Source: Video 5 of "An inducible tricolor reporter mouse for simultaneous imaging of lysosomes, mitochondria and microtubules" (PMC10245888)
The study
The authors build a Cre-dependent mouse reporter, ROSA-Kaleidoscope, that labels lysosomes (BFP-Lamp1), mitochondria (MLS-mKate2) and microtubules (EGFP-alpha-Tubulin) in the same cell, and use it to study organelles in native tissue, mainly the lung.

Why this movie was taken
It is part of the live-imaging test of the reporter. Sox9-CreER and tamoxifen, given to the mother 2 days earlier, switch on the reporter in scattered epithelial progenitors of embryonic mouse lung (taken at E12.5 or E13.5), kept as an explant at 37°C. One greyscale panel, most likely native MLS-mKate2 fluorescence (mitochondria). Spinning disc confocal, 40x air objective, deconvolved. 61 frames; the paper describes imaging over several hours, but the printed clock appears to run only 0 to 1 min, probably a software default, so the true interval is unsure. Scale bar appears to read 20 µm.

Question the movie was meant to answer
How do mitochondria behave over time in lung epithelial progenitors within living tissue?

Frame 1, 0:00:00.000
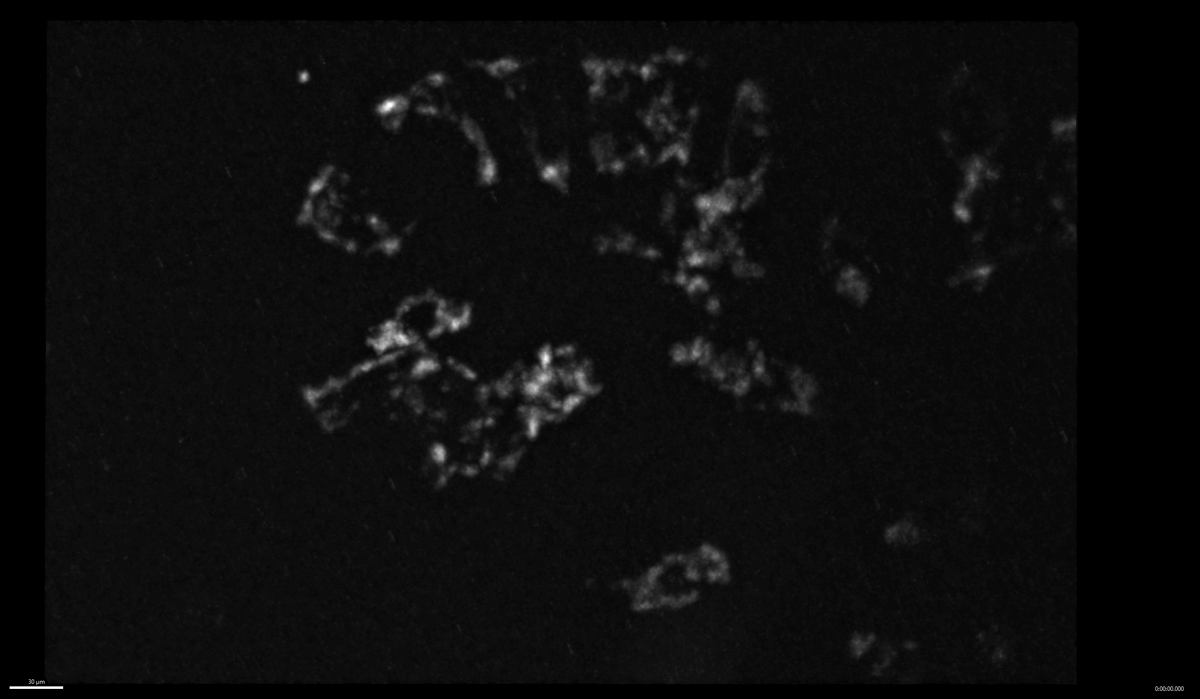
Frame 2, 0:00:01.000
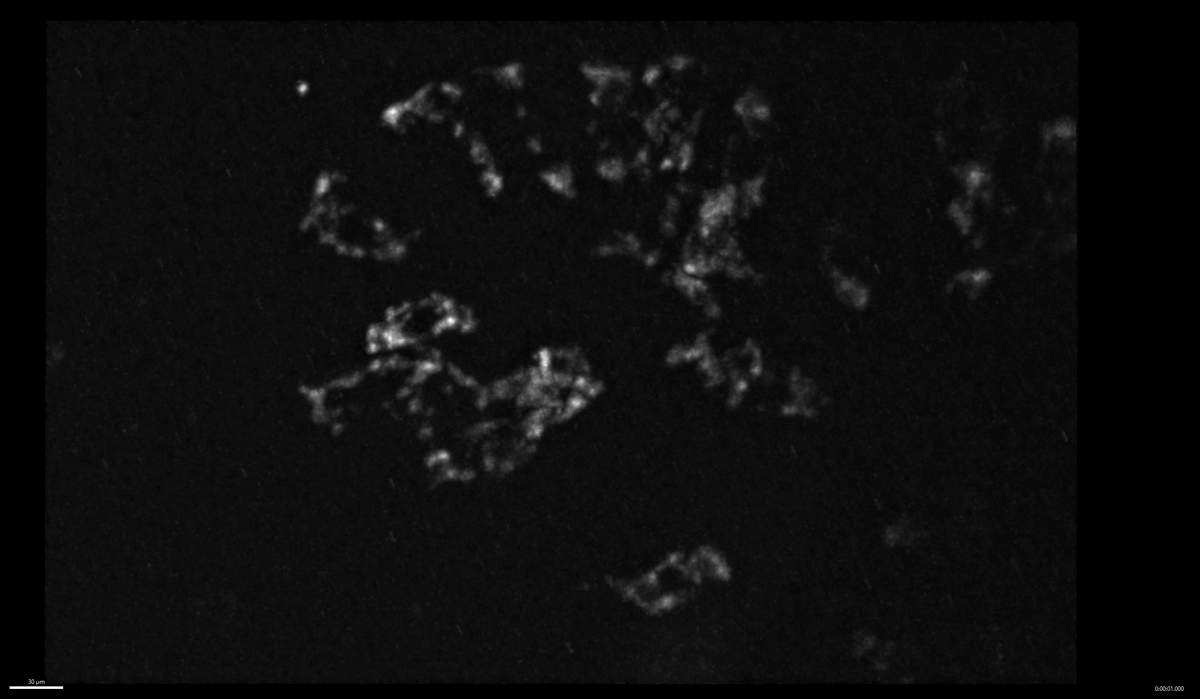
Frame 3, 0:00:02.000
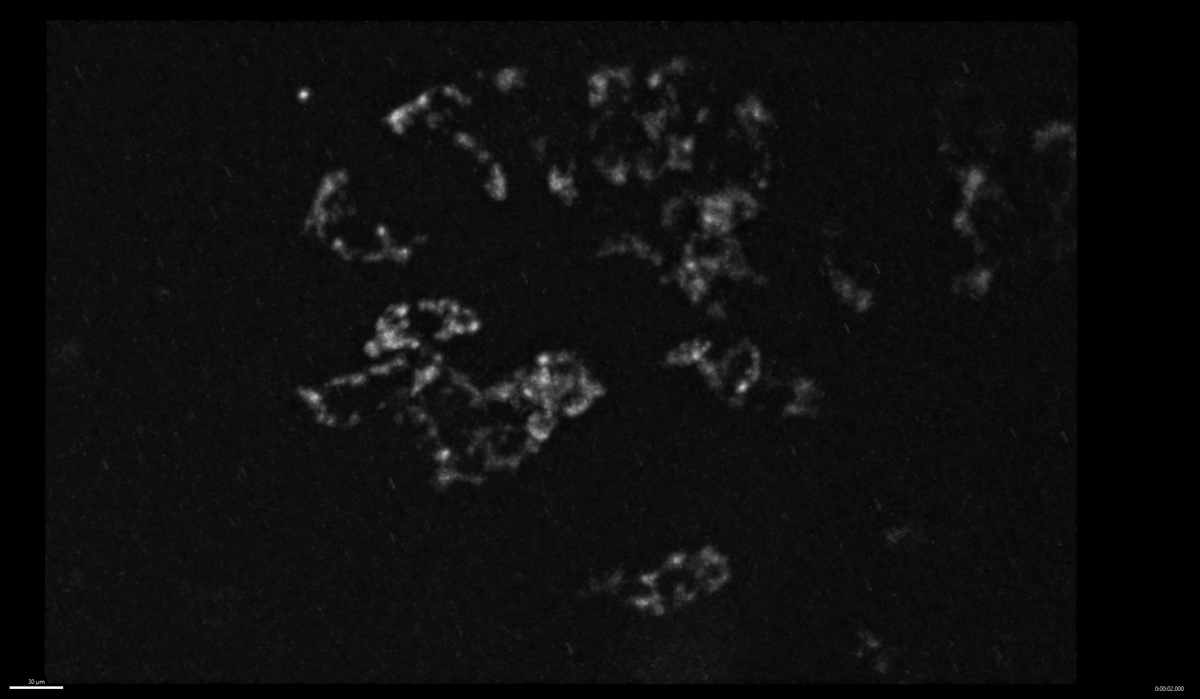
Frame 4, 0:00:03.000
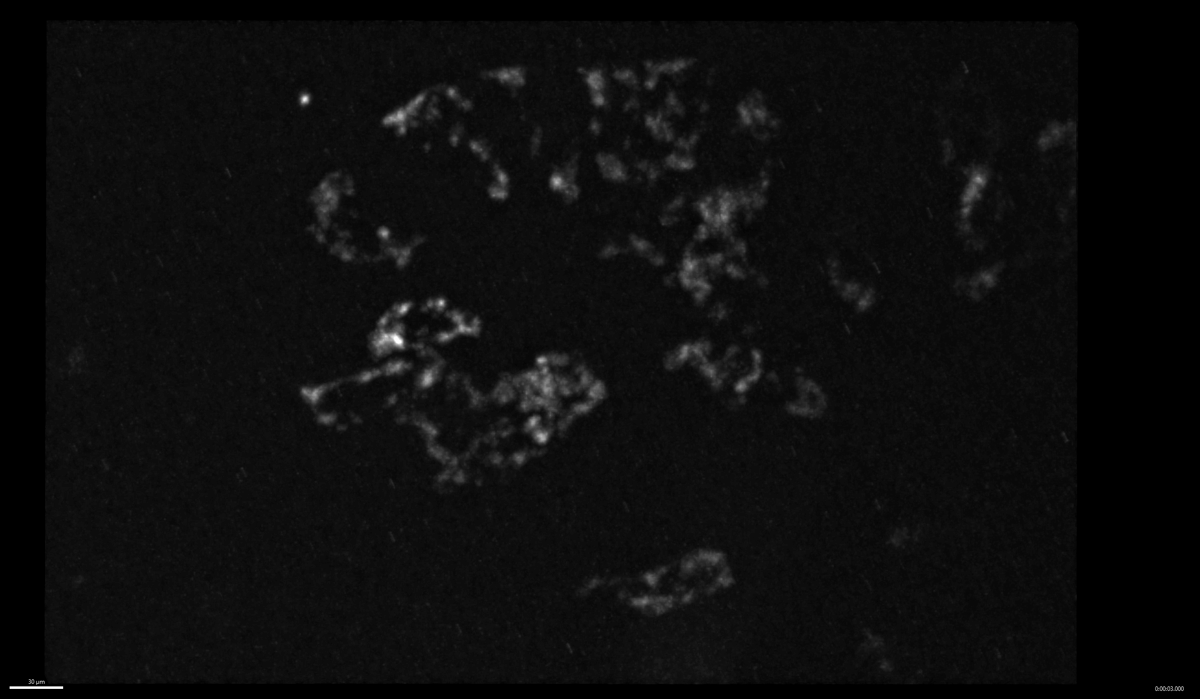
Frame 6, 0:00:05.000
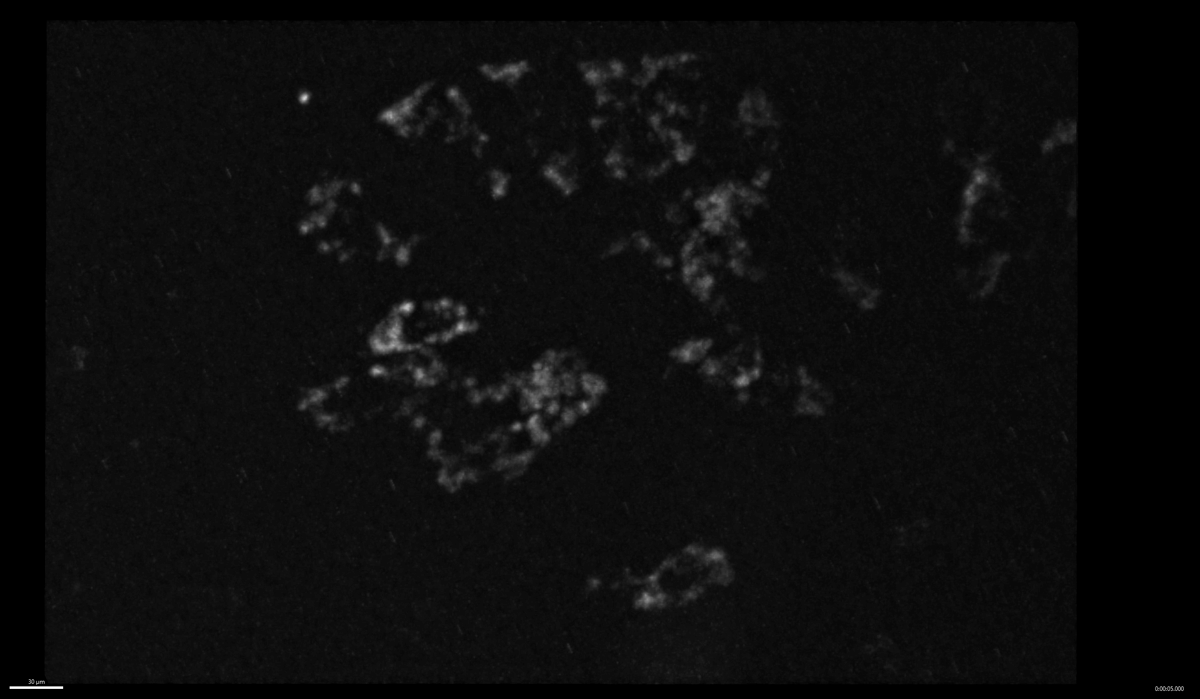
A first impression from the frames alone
Mitochondria leave the space-facing processes while tubulin still fills them. At the start, the bent cell has a mitochondrial strand running to a bright tip, and the tall neighbour has a bright end cluster. The strand breaks up, then the tip clusters fade. Earlier measurements put the bent process at about 0.6 of the cell body's mitochondria-to-tubulin ratio by frame 6 and about a quarter by frame 18, with no lasting recovery. The C-shaped cell follows by about frame 49. If the space is lumen, mitochondria are being lost from the apical side. Retrograde withdrawal, local mitophagy, light or explant stress, or a normal step of cell shape change are all possible. The loss is well supported; its cause is inference.

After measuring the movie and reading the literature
Mitochondria thin out at lumen-facing cell ends
In one explant of embryonic mouse lung, imaged in one plane, mitochondrial signal fell relative to tubulin in all five lumen-facing areas measured and in none of five body or outer areas within about an hour; a shift of the imaging plane is not excluded and the cause is untested.

The decisive tests, z volumes, a second field and a low-light control, cannot be run on these files. What follows rests on one plane of one explant.

Sox9-labelled progenitors reach from the outer border of the lung bud to a lumen, labelled as such in Fig. 5A, so the processes in question are lumen-facing ends. At 4 min per frame, frames 1 to 18 span about 68 min.

The observation holds. A mitochondrial strand runs down the bent cell to a bright tip; it gaps between frames 2 and 6 and the tip cluster fades by frames 12-18, while the tubulin outline persists. The process M/T ratio falls from 0.51 to 0.17 while the body stays at 0.50-0.60. Between frames 1-3 and 15-20 the ratio falls in 5 of 5 measured lumen-facing areas (x0.39-0.63) and in none of 5 body or basal areas (x0.91-1.21). The C-shaped cell falls by frames 17-20, not only by frame 49.

Several measurements cut the other way. Part of the fall comes by frames 3-5, while the tissue shifts, although all five double ratios go on falling afterwards. Tubulin also drops in the bent process, x0.38 against x0.81 in the body. The tall tip keeps about half its ratio, and both block areas partly recover. An isolated cell's ratio rises 2.6-fold, so the ratio is not a pure measure of mitochondria. In 3 of 5 areas, however, tubulin keeps its apical/body proportion while mitochondria do not. I put plane shift at about 35% and real depletion at about 50%.

Uniform bleaching does not explain a one-ended fall. As to mechanism, the kymograph suggests the proximal strand moves toward the bent cell's body and the C cell's front backs away, but the tip cluster fades in place and the body's signal does not rise. 'Leave' is therefore inferred. A lysosome enters the bent neck, but mKate2 at it is clearly raised only after most loss. Nuclear movement was not demonstrated. A response to explanting or light is plausible and untested.

The source reports jitter, occasional dashes and general fading. Fig. 5B is the same field, so nothing repeats independently. The nearest opened paper reports basal mitochondria in albino retinal pigment epithelium, a static difference. What is left as new is the loss over an hour in these five areas; volumes at two light doses with photoconverted apical mitochondria would decide what it is.

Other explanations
1. Slow z drift or tilt, so that the section leaves the mitochondria-rich depth of these ends (about 35%). For: about 6 px early shift; part of the fall by frames 3-5; bent process tubulin x0.38; lower cells change section early; bent cell's total M/T ends nearly unchanged (0.53 to 0.42 to 0.49, from a check sums); the isolated cell's ratio rises 0.45 to 1.17; two areas partly recover. Against: 5 of 5 areas change in one direction, the fall continues after frame 5, and tubulin apical/body ratio is kept in 3 of 5.

2. Nuclear movement or cell shape change displacing mitochondria (about 8%). Nucleus-to-apex distance in C did not fall (67 to about 75-80 px, noisy); the bent-cell tracking failed. Not demonstrated, not excluded.

3. Local mitophagy (about 5%). A lysosome enters the bent neck around frame 12. mKate2 at it against its surround is 7.2 vs 5.9 (frame 12), 2.5 vs 0.4 (14), 2.9 vs 8.9 (16), then 5.2 vs 0.0 (18), 9.4 vs -0.3 (20), 18.7 vs 0.7 (25). The clear excess comes after most loss; bleed-through was not controlled; seen in 1 cell only.

4. Uneven bleaching, saturation or repeated frames (about 2%): not supported by body/basal ratios and a check. Light or explant stress is a possible trigger of the best explanation, not a separate test here.

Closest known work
PMC10245888 (source; passages read): same movie; general motility and fading, no apical depletion reported.
PMC9651161 (opened, passages read; nearest): live imaging in retinal pigment epithelium, with mitochondria concentrated basally in albino but not pigmented mice, and a warning that fixation alters distribution. Same: apicobasal mitochondrial position in a polarized epithelium. Differs: a static strain difference in postmitotic tissue. Left as new: the change over about an hour in 5 of 5 measured lumen-facing areas of embryonic lung, in one field.
PMC11567556 (opened, passages read): light dose in intestinal organoid imaging changes mitochondrial and oxidative stress genes; a possible cause, nothing on position in the passages read.
PMC9700781 (opened, passages read): mitochondrial capacity matters in SOX9+ lung progenitors; nothing on live apicobasal position in the passages read.
Search hits only, not opened: PMC5793800 (Miro proteins and mitochondrial distribution), PMC11853634 (phototoxic pearl-necklace mitochondria), PMC10095797 (polar mitochondria in plant zygotes).

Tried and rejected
Automatic local registration of the bent cell failed in later frames, so hand-placed anchors interpolated between key frames were used with an adaptive tubulin mask. Automatic nucleus-hole tracking jumped between holes. Lysosome/mKate2 overlap gave mixed early and late-positive results in one cell. Fig. 5B was checked as a possible second field and rejected as the same field. Mass conservation in the bent cell was examined and does not show arrival in the body. The first script failed on an import. An identifier named in passing in my first submission was not from any tool result and is removed.

